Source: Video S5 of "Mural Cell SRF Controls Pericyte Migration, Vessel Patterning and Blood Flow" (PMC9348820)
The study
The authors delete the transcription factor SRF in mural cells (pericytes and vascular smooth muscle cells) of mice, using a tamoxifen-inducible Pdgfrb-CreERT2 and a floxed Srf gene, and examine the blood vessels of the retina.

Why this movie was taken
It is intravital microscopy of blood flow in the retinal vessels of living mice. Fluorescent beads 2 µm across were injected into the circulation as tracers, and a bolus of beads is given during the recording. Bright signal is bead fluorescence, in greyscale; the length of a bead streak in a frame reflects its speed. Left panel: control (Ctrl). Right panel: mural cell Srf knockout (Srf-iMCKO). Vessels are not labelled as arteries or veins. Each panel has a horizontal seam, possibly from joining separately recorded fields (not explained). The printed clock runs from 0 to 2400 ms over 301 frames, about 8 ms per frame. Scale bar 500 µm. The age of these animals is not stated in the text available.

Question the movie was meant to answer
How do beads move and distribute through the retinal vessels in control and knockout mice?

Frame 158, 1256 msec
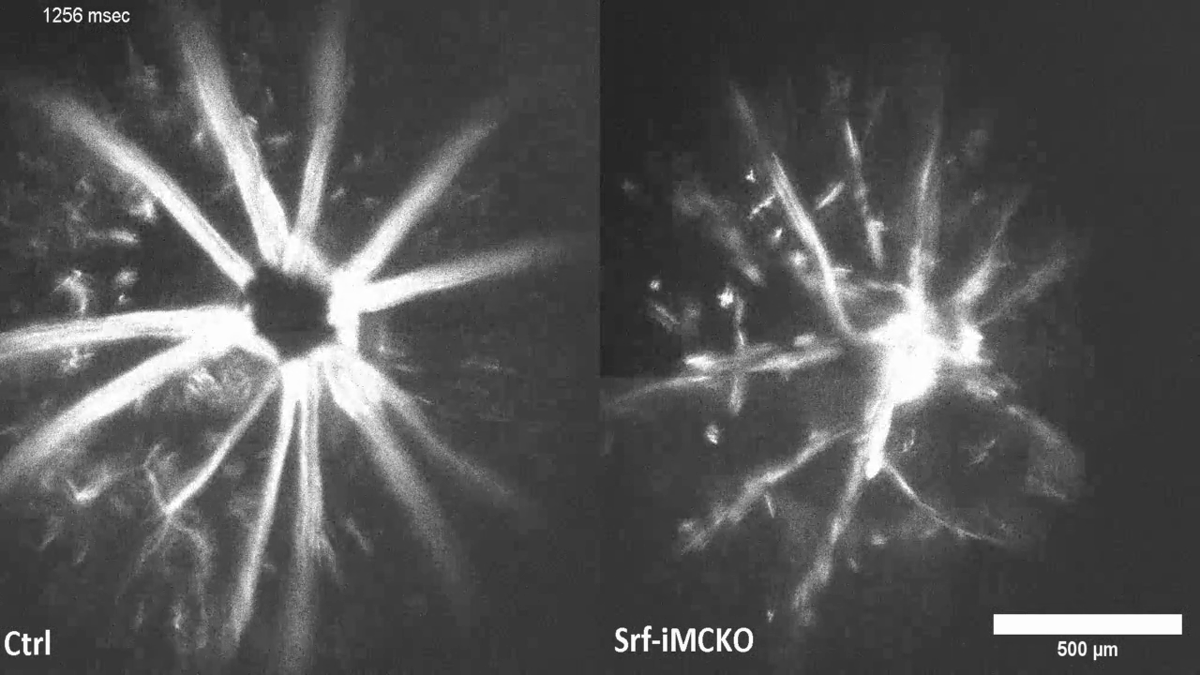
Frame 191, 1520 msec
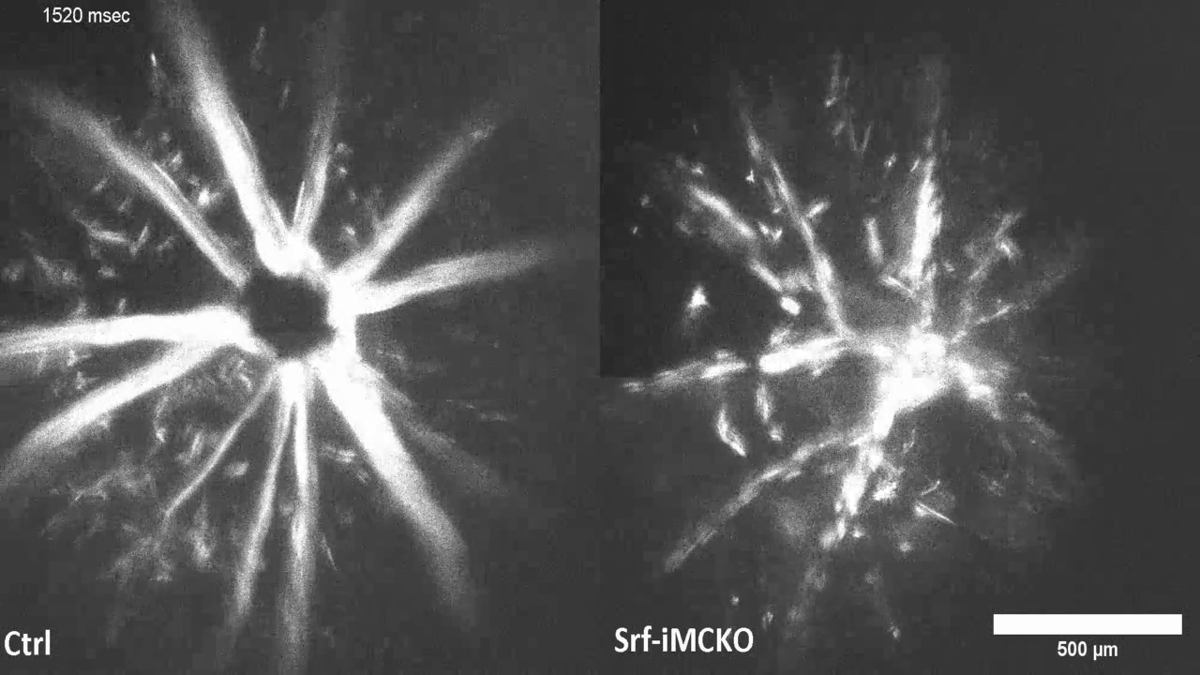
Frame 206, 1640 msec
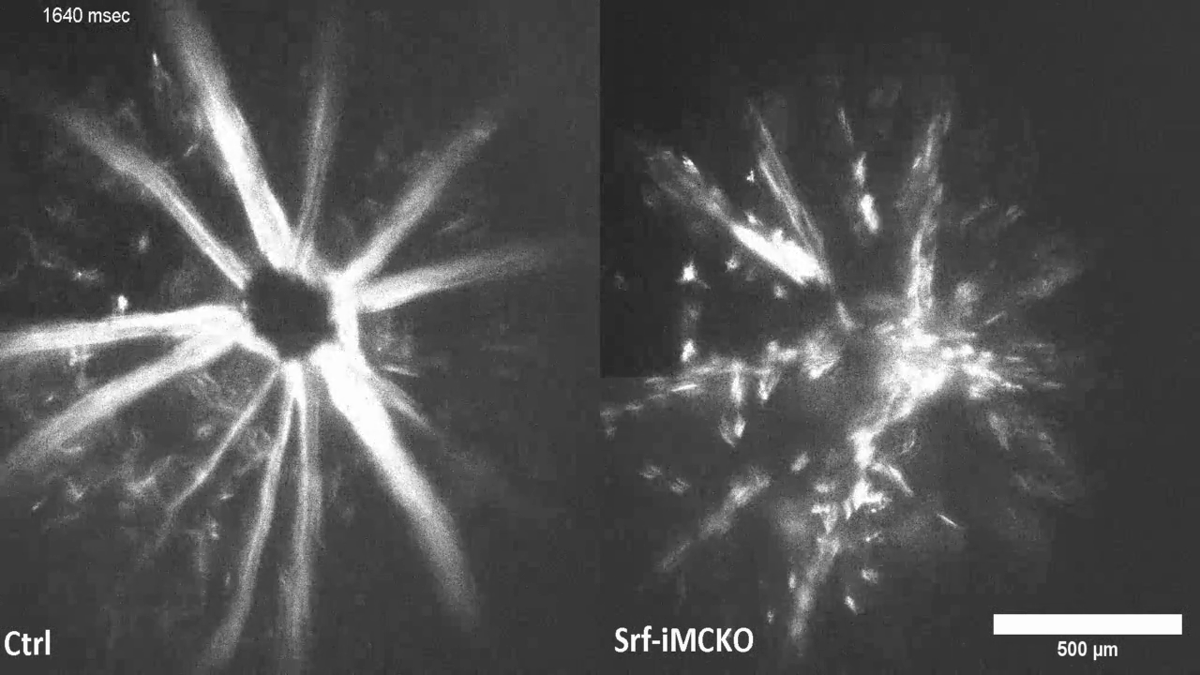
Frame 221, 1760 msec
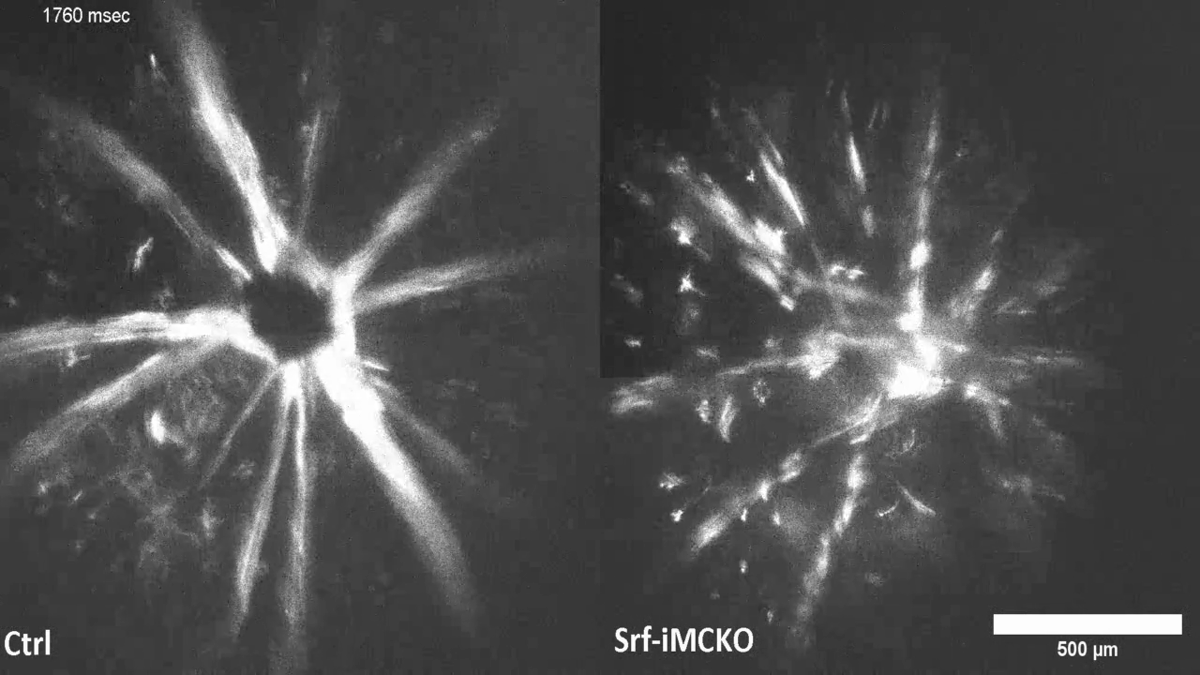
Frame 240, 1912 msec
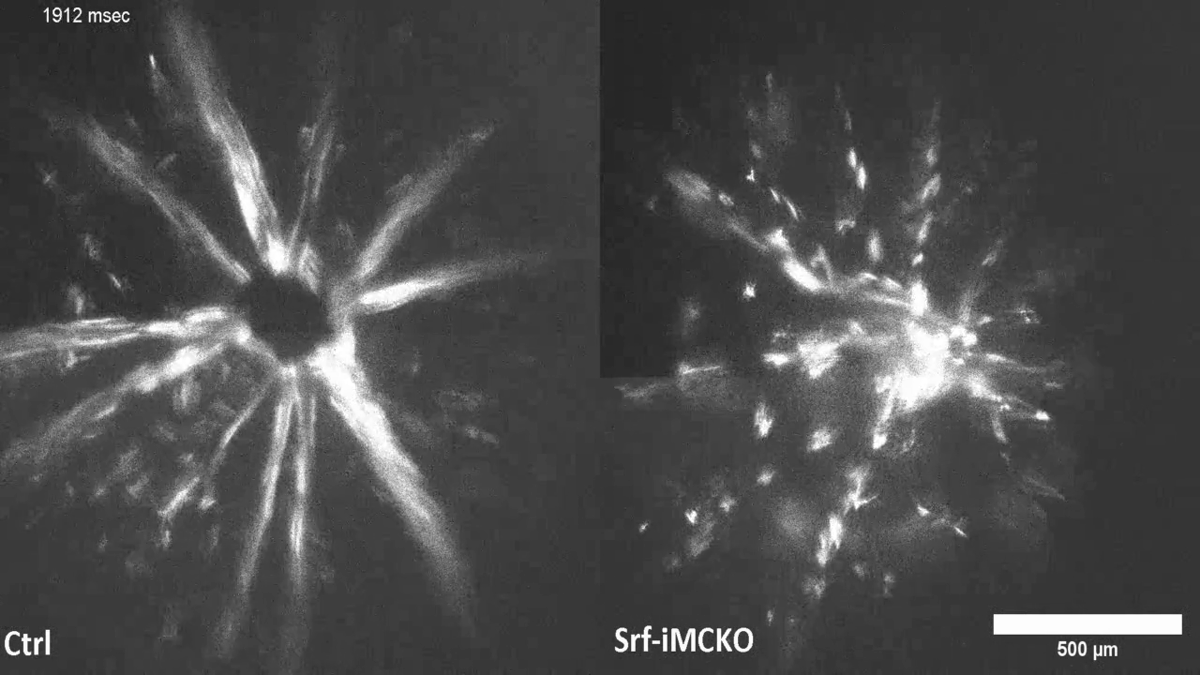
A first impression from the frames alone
Two veins of one retina carry different pulses. Seen and recorded in the notes: beads run inward in both vessels. The lower-left vein alternates between compact beads and streaks 16-30 ms behind the arteries, while the upper-left vein keeps strands without a clear beat. Inference: a low-resistance route, such as a dilated channel or shunt, could pass the arterial pulse to one vein only. A different cause is venous pulsation set by eye pressure near the nerve head, acting on veins of different compliance. No shunt is resolved here.

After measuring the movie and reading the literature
Widest vein shows a weak, uncertain heartbeat
In one mutant mouse retina, some narrow veins speed up just after each heartbeat while the wide high-flow vein does so only weakly, but the gap between the two veins named is at the edge of what this movie can show, and the paper's flow values contradict the first reader's idea of which vein is fed by a shunt.

The tests do not all agree, so the limits come first. A displacement-based speed test finds the heartbeat in three of three arteries and in one narrow vein above the disc, but not in lower-left (LL) or upper-left (UL). Streak length gives a stronger beat in LL than UL, but the difference narrowly includes zero, vanishes in short segments, and could come from bead crowding. UL itself carries a small beat, so "without a clear beat" is fair and "no beat" is not.

What supports the reader is streak orientation and the eye. Systole recurs every 119 ms. In two inspected beats the arteries become streaks while LL still shows compact beads; LL follows two to three frames later while UL shows strands throughout. Orientation modulation over eight beats is 0.11 in LL and 0.06 in UL; the absolute difference just touches zero, while the relative one excludes it. LL trails the clean arteries by 16-29 ms, matching the reader's figure. Blur, crowding, and a synthetic mix of depths and speeds did not reduce LL to UL's level on this measure. Of five other veins, two beat clearly more than UL, LL marginally, and two not; one of these is nominally weaker than UL.

The interpretation fails on identity. The reader supposed a low-resistance route passes the pulse into LL. Figure 8A marks these vessels: UL carries 70 nl/s, LL 10 nl/s. A flow of 70 lies among the circled malformed veins, and the authors say flow is redirected through shunting veins. If either is shunt-fed, it is UL, the steadier one. That UL is shunt-fed is inferred from flow; the connection is outside the field.

Why a high-flow vein might be steadier is untested. Spreading one flow oscillation over a wider lumen, damping in a compliant channel, eye-pressure effects and signal mixing in a wide vessel all remain open. Movie S6 has a wide vessel without a significant beat beside a beating artery, but appears to be the same retina, so there is no independent repeat.

The paper plots one pulsing knockout vein (Fig. 8C) and arterial wall motion (Fig. 7C), but I found no comparison of pulsatility between vein classes. Its model has arterial pressure reaching the shunt vein (Fig. 7E), and an opened study of human fistulas found larger, delayed venous pulses, so a damped shunt vein would be unexpected. From one retina and eight beats it is a weak lead. Speed traces for each vein in the other three knockout animals would settle it.

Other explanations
1. Measurement: wide lumen, overlapping beads, scatter. Streak-length contrast can be explained by density; orientation contrast survived blur, density and one synthetic depth/speed mix, but real depth profiles are untested. About 35%.
2. First reader's shunt into LL: contradicted by 10 versus 70 nl/s. About 5%.
3. Eye-pressure-driven venous pulsation on veins of different compliance: fits the shared LL and UM delay; needs pressure records, not available; untested. About 25%, may coexist with the best explanation.
4. LL contains an artery: Fig. 8A shows it as a separate vein; its outer half alone keeps the delayed orientation beat (0.13, p<0.001), though its outer-half streak-length beat is weak in frames 171-233 (p=0.10). About 5%.
5. Seam or timing artefact: arterial orientation peaks are 21 ms below the seam and 27-33 ms above or at it, under one frame to 1.5 frames apart, smaller than most of the LL delay. About 3%.

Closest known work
Nearest opened: PMC9348820 (source; passages, figures, supplement): same retina and veins, flow split, one pulsing vein trace. Left as new: only the vein-to-vein pulse comparison, which is marginal here.
PMC11182162 (opened by passages): human carotid-cavernous fistula, outside the eye; retinal venule pulse larger and delayed (10.7% of the cycle). Same: delayed venous pulse in an eye with AV shunting. Differs: species, fistula site, whole-eye effect; no comparison of shunt and non-shunt veins in one retina in the passages read.
PMC10454173 (opened by passages): adult SrfiMCKO retina with AV shunts; no bead speed or pulse in the passages seen.
Not opened, abstracts only: PMC6993596 (renal AV fistula with pulsatile draining vein, opposite expectation), PMC6414623 (pulsatile flow in healthy human retinal veins), PMC7214844 (pulsatility in small cerebral veins).

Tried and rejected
Circular-shift null for the speed model kept the heartbeat period and failed on arteries; replaced by frame permutation, which finds 3 of 3 arteries and UM but not LL or UL. Earlier claim that UL is the exception or least pulsatile vein: withdrawn, UR is lower by orientation. Earlier use of late bolus arrival as support: withdrawn, strips disagree. Orientation without static-bead removal superseded. R vein has no streak-length beat over frames 170-294 (p=0.25) while LR does. Control panel cannot serve as a negative. S6 onset picking was poor, replaced by a period fit.

